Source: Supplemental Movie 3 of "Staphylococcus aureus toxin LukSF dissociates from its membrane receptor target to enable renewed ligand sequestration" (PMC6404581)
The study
The authors use fluorescence microscopy on human embryonic kidney (HEK) cells to study how the two-component pore-forming toxin LukSF (subunits LukS and LukF) assembles on cell membranes carrying its target, the human C5a receptor (hC5aR). LukS is the subunit known to bind this receptor.

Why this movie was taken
It is a three-colour experiment to view receptor and both toxin subunits on the same live cells. Green is hC5aR fused to monomeric GFP; red is LukS labelled with Alexa Fluor 647; blue is LukF labelled with Alexa Fluor 594. Both subunits carry mutations for dye labelling. Cells were imaged after toxin addition and washes. It is a single merged panel, taken by standard TIRF microscopy, which excites a layer about 100-130 nm deep next to the coverslip, at low laser intensity. Exposure was 50 ms, with sampling about every 2.5 s; the recording lasts about 13 min, shown at 40x speed. No clock or scale bar is visible in the supplied frames.

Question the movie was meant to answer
Where are the receptor and the two toxin subunits relative to one another, and what happens to them and to the cells over time?

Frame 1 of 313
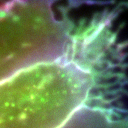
These are HEK cells made to carry hC5aR-mGFP, a G-protein-coupled receptor that normally senses the complement fragment C5a on phagocytes. LukSF exploits it as a docking site: LukS binds the receptor and LukF joins LukS. From other work, the subunits alternate in an octamer that inserts a β-barrel through the membrane, letting ions leak and eventually killing the cell. The movie asks whether receptor and subunits stay together as this proceeds.

Toxin has already been added and washed off, so what remains is mostly bound. Neighbouring cells press together, and their shared borders carry receptor, LukS and LukF at once, nearly white in places; two apposed membranes probably add to that brightness. The cells still grip the coverslip through a spread lamella and thin filopodia or retraction fibres, which carry receptor with clear LukF signal. Beneath the cell bodies, receptor and LukS dominate and LukF looks weaker, though uneven illumination or channel scaling could contribute. Round, receptor-rich spots there, many with little toxin, are probably vesicles the toxin has not reached; a few also contain LukS, perhaps through uptake. Overlap at this resolution shows co-enrichment, not assembled pores, and no cell here is obviously lysed.

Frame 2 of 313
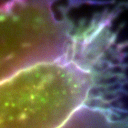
The cells hold their shape and contacts over these roughly 2.5 seconds: the shared borders, spread lamella and fibres gripping the coverslip keep their positions. What drops is the hC5aR-mGFP signal, and it drops by the same quarter everywhere, from the darkest cell-free areas to the brightest borders. Endocytosis or shedding would remove receptor patchily and could not dim the background in proportion, so this is most likely a display change after an overexposed first frame; some mGFP bleaching may hide within it. The borders and fibres now look richer in LukS and LukF mainly because receptor has been scaled down, so this is not evidence of new toxin binding or of subunits leaving the receptor. LukS itself is not imaged anew here.

Most receptor-rich spots in the central cell stay put, as expected of tethered or slow vesicles near the membrane. One bright receptor spot in the upper cell appears to have shifted, possibly by vesicle transport, though a single step cannot establish that. No blebbing, swelling or lysis is visible.

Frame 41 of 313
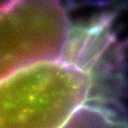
Over about 100 seconds the upper cell rounds its margin, while the neighbouring lamella and fibres reorganise. The deep notch in the upper cell's edge closes in a single step of about 2.5 seconds, some 35 seconds into the interval, leaving a smooth convex contour. The lamella pulls into straight ribs between the cell border and its outer attachments, as if under tension, and the fibre mesh beside the central cell thins and blurs. So sudden a closure suggests that an attachment let go; water entry through LukSF pores could supply the strain but would be expected to round the edge more gradually. Focus drift may add blur, though it would not reshape the edge.

Receptor, LukS and LukF still share the cell borders. Their brief separation along the moving lamella edge is not complexes coming apart: LukS is imaged only about every 50 seconds and held between, while receptor and LukF are renewed each frame. In the central cell, a few small spots carry LukS as well as receptor, which fits uptake, but their LukS contrast does not grow. The cells remain intact, without visible lysis.

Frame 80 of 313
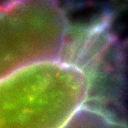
The central cell now rounds up as its upper neighbour did earlier. The angular corner where it met the ribbed lamella becomes a smooth curve within about the first 15-35 seconds of this interval, as receptor and LukF show, and its free margin then creeps inward. The upper cell's edge also draws back slightly, while the lamella's ribs tilt and thin but keep their outer attachments. Swelling through LukSF pores remains possible, but loss of adhesion or cortical contraction would also round the cells, and no dye or ion signal here separates them.

Beneath the central cell, receptor seems to gain over LukS, but within each signal the cell body keeps the same strength relative to the border, so display scaling explains this and no receptor gain is needed. The receptor-rich vesicles stand out slightly less, though most stay in place. Borders still carry receptor, LukS and LukF together, so there is no sign of wholesale separation, and no cell visibly lyses.

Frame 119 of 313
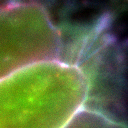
The upper cell loses part of its hold on the coverslip: about 35 seconds into this interval its free margin recoils inward within roughly 5 seconds, then nearly stops. So fast a recoil favours sudden adhesion failure under tension over swelling alone, though toxin-driven swelling could have strained the adhesions. A LukS-rich patch lies for a short while outside the new edge without matching receptor or LukF; it is the earlier LukS image, held until its next exposure, not LukS released from the membrane. The retreat ends at a small corner, probably a surviving anchor.

The ribs beside the central cell now converge on one point and draw its border into a slight peak, consistent with taut tethers. The larger of their outer attachments dims relative to the cell border in receptor, LukF and LukS alike, receptor by about a quarter and the toxin somewhat less; lifting or thinning of that membrane, with some mGFP bleaching, could explain this without the complexes separating. The central cell keeps its rounded shape, most vesicles and its three-colour borders, and neither cell visibly lyses.

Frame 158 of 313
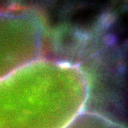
The upper cell keeps losing its hold, now peeling back along its contact with the central cell. Its lower corner pulls away in a single step of about 2.5 seconds, some 22 seconds in; the margin then only creeps until a second, larger retreat begins in the last 5 seconds. Stepwise failure of adhesions under tension fits this better than swelling alone, though pore-driven swelling could add strain.

A LukS-rich patch appears to stay where the corner had been, but it is the LukS image taken before the corner left. When LukS is next imaged, about 55 seconds in, it has fallen there about as much as receptor and LukF have, so there is no sign of LukS left behind by itself.

The ribs fade and partly break up, while their outer attachments round up; the one farthest out along the central cell becomes a small ring with a LukF-bearing rim, still joined to the cell border by a thin straight thread. That is how retraction fibres would look as they pearl into vesicles on tethers. The central cell keeps its shape and three-colour borders, and neither cell visibly lyses.

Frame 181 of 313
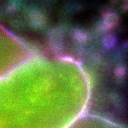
The upper cell loses its remaining free corner within the first 2.5 seconds, completing the retreat that had just begun, and its margin then creeps inward, again like adhesion failure followed by slow relaxation. The central cell does the opposite: its border bulges slightly outward, flattening the dent beside the bright contact. Outward growth fits swelling through LukSF pores better than contraction does, though release of the ribs' pull or respreading could also cause it.

LukF and receptor seem to run ahead of LukS on both cells, inward on one and outward on the other, until all three nearly coincide again at the end. This is the held LukS image falling behind and then being renewed, so receptor and both subunits move together with the membrane.

The outer remnants now show toxin-bearing rims, as closed membrane vesicles would, and thin LukF-bearing threads still tie some of them to a corner of the central cell's border. Their apparent LukS gain over receptor comes with a rescaled LukS image, so it need not mean new binding. Neither cell visibly lyses.

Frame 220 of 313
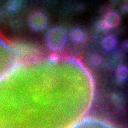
The cells are coming apart while the central cell swells or spreads. The upper cell keeps retreating, and from about midway its corner peels off the central cell, opening a gap with a hazy film that carries LukF as well as LukS, probably membrane left behind or out of focus. The lower neighbour also draws back and rounds. Meanwhile the central cell's free border bulges outward, consistent with water entry through LukSF pores, although lost neighbour contact and tether release would also permit it. The bright contact jumps toward the gap about 20-25 seconds in and compacts into a spot, its LukS image following late.

Two membrane tethers snap. About 40 seconds in, a LukF-bearing bead runs along the thread of the outermost ring to the cell border within about 5 seconds, and the thread is gone. About 90 seconds in, a bead forms on a second thread, which also vanishes. These recoils show the threads were under tension.

The remnants end round, with clear LukF- and LukS-bearing rims, as resealed vesicles would. Receptor shows no rim on them, only a weak filled disc, although it still outlines the lower cell in the same frames, so blur alone does not explain its absence; bleaching or loss from the toxin-rich membrane could. The cell bodies remain visibly unlysed, though leakage is untested.

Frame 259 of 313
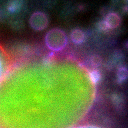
The cells continue to separate, and one toxin-coated membrane vesicle returns to the central cell. It starts moving about 30 seconds in and reaches the border within about 10 seconds, covering some three of its own diameters in two quick hops with a brief pause and a change of direction between them. Its visible tether had already snapped, and a bent path is not what one taut thread would give; release from the coverslip followed by drift and sticking is at least as likely as an unseen second tether. It then stays at the border and becomes smaller and brighter. Nothing here proves fusion. LukS marks the old position only until it is next imaged, then joins receptor and LukF at the border.

The largest remnant rounds from oval to circular, as a vesicle released from tension would. The bright spot between it and the cell, left from the former contact, shrinks to a small LukS- and LukF-bearing point. Both neighbours retreat further. The central cell's side still bulges slightly, but its upper border flattens and blurs, so uniform swelling through LukSF pores is not supported. Its receptor-rich body shows no visible lysis.

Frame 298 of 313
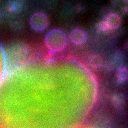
The upper cell reverses its retreat: from about 50-60 seconds in, its margin bulges back toward the central cell. Pore-driven swelling could do this, but so could respreading or the whole cell shifting. LukS now lies inside receptor and LukF at this advancing edge, as an older, held LukS image must, so the subunits are not parting. The lower neighbour recedes almost out of view.

The vesicle docked on the central cell loses its distinct shape about 55-67 seconds in: its bright LukF spot spreads along the border and merges into a smooth line. The LukF signal of that stretch of border does not fall as the spot disappears, so the membrane probably fused with, or flattened against, the plasma membrane rather than leaving the TIRF layer. The border sharpens at the same moment, however, so a small focus shift may contribute.

Below the largest vesicle, the toxin-bearing point lengthens into a short bar that changes its tilt. About 95 seconds in, it abruptly resolves into a bead close to the vesicle and a second spot beside the cell, as a membrane link rearranging would. The other remnants stay round and toxin-rimmed, and the central cell retains its receptor-rich body without visible lysis.

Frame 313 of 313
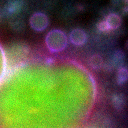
The largest vesicle and the central cell keep their two toxin-bearing spots between them: a small bead against the vesicle and a second, fixed spot beside the cell, both present from the start of this interval. The bead sits closer to the vesicle and in the very last frame merges with its near rim, leaving a bright patch there, while the cell-side spot stays where it was. A membrane tether drawing its bead into the vesicle would do this, but no recoil toward the cell is seen, and one final frame cannot show that the link has parted.

LukS appears to drop on the vesicles and the central cell's border and body in a single early step, while it brightens on the upper cell, where it now coincides with receptor and LukF. This is the renewed LukS image, rescaled to the upper cell's bright advancing edge, so it is not evidence of LukS unbinding.

Both cell margins barely move, so the upper cell's advance has stalled. By the end, the central cell's border and the vesicle rims still carry both toxin subunits, and no lysis is visible; pore formation itself remains untested here.

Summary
LukSF reaches human cells by docking on hC5aR: LukS binds the receptor and LukF joins it. In other work, the two subunits are thought to alternate in an octameric membrane pore (PMC3578777). Here toxin is already bound at the start, and receptor, LukS and LukF share the cell borders, lamella and fibres. Receptor-rich vesicles beneath the cells carry less toxin.

The upper cell's edge rounds in one step at about 0.6 min and the central cell's corner by about 2.2 min, while the lamella tightens into ribs. The upper cell then retreats in abrupt steps of a few seconds, at about 3.9, 5.3 and 6.5 min, probably as adhesions fail under tension, and by 9 min a gap has opened between the cells. From about 6.5 min the central cell's free border bulges outward. Swelling through pores is possible, but so are respreading and release from neighbours. The ribs pearl into round vesicles with toxin-bearing rims; two of their tethers snap at about 8.2 and 9.1 min. One vesicle returns to the border at about 9.8 min and merges into its outline near 11.8 min. No cell body visibly bursts, although the authors' caption to their companion movie describes similar vesicles as released during lysis.

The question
The movie answers partly. Receptor, LukS and LukF are enriched together on cell borders and fibres (frames 1 and 80), and both subunits persist on the border and vesicle rims to the end (frames 259 and 313). LukS is imaged only about every 50 seconds, so the LukS offsets at moving edges are outdated images, not subunits separating. Each signal is also rescaled frame by frame, so absolute gains and losses cannot be read; comparisons within one signal can. By these, receptor loses its border excess over the cell body, from about 1.3-fold to none, and forms no rim on the vesicles (frames 220 and 259), while LukF stays concentrated at both. The changes in the cells are clear: rounding, retreat and vesicle formation. Their cause is less so. In the companion movies of another cell, fibres persist with LukS alone and round up into vesicles after LukF is added, which points to the complete toxin, but there is no leakage signal. TIRF at this resolution cannot show subunit contact or assembled pores.

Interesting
First, receptor and toxin diverge by place. Receptor may leave once toxin assembles, or surface mGFP may bleach against a protected intracellular pool. Confidence is high in the pattern and low in the cause. Bleach-corrected raw intensities, FRET and a LukF mutant that cannot assemble would test this.

Second, fibres and lamella become toxin-rimmed vesicles. This could be shedding of damaged membrane, as HEK cells do with another pore-forming toxin, streptolysin O (PMC3931818), or simply breakup of retracting tethers. I am fairly sure of the origin of those followed from the ribs, but unsure of any protective role. Compare LukS-only cells imaged the same way, calcium-free medium and blocked ESCRT, a membrane-repair machinery.

Third, one vesicle returns to the cell and merges into its border. The border's LukF does not fall as the vesicle vanishes, which favours fusion or flattening over loss from focus, and this could bring toxin back to the plasma membrane. A lumenal dye with fast, simultaneous three-dimensional imaging would separate fusion from flattening.

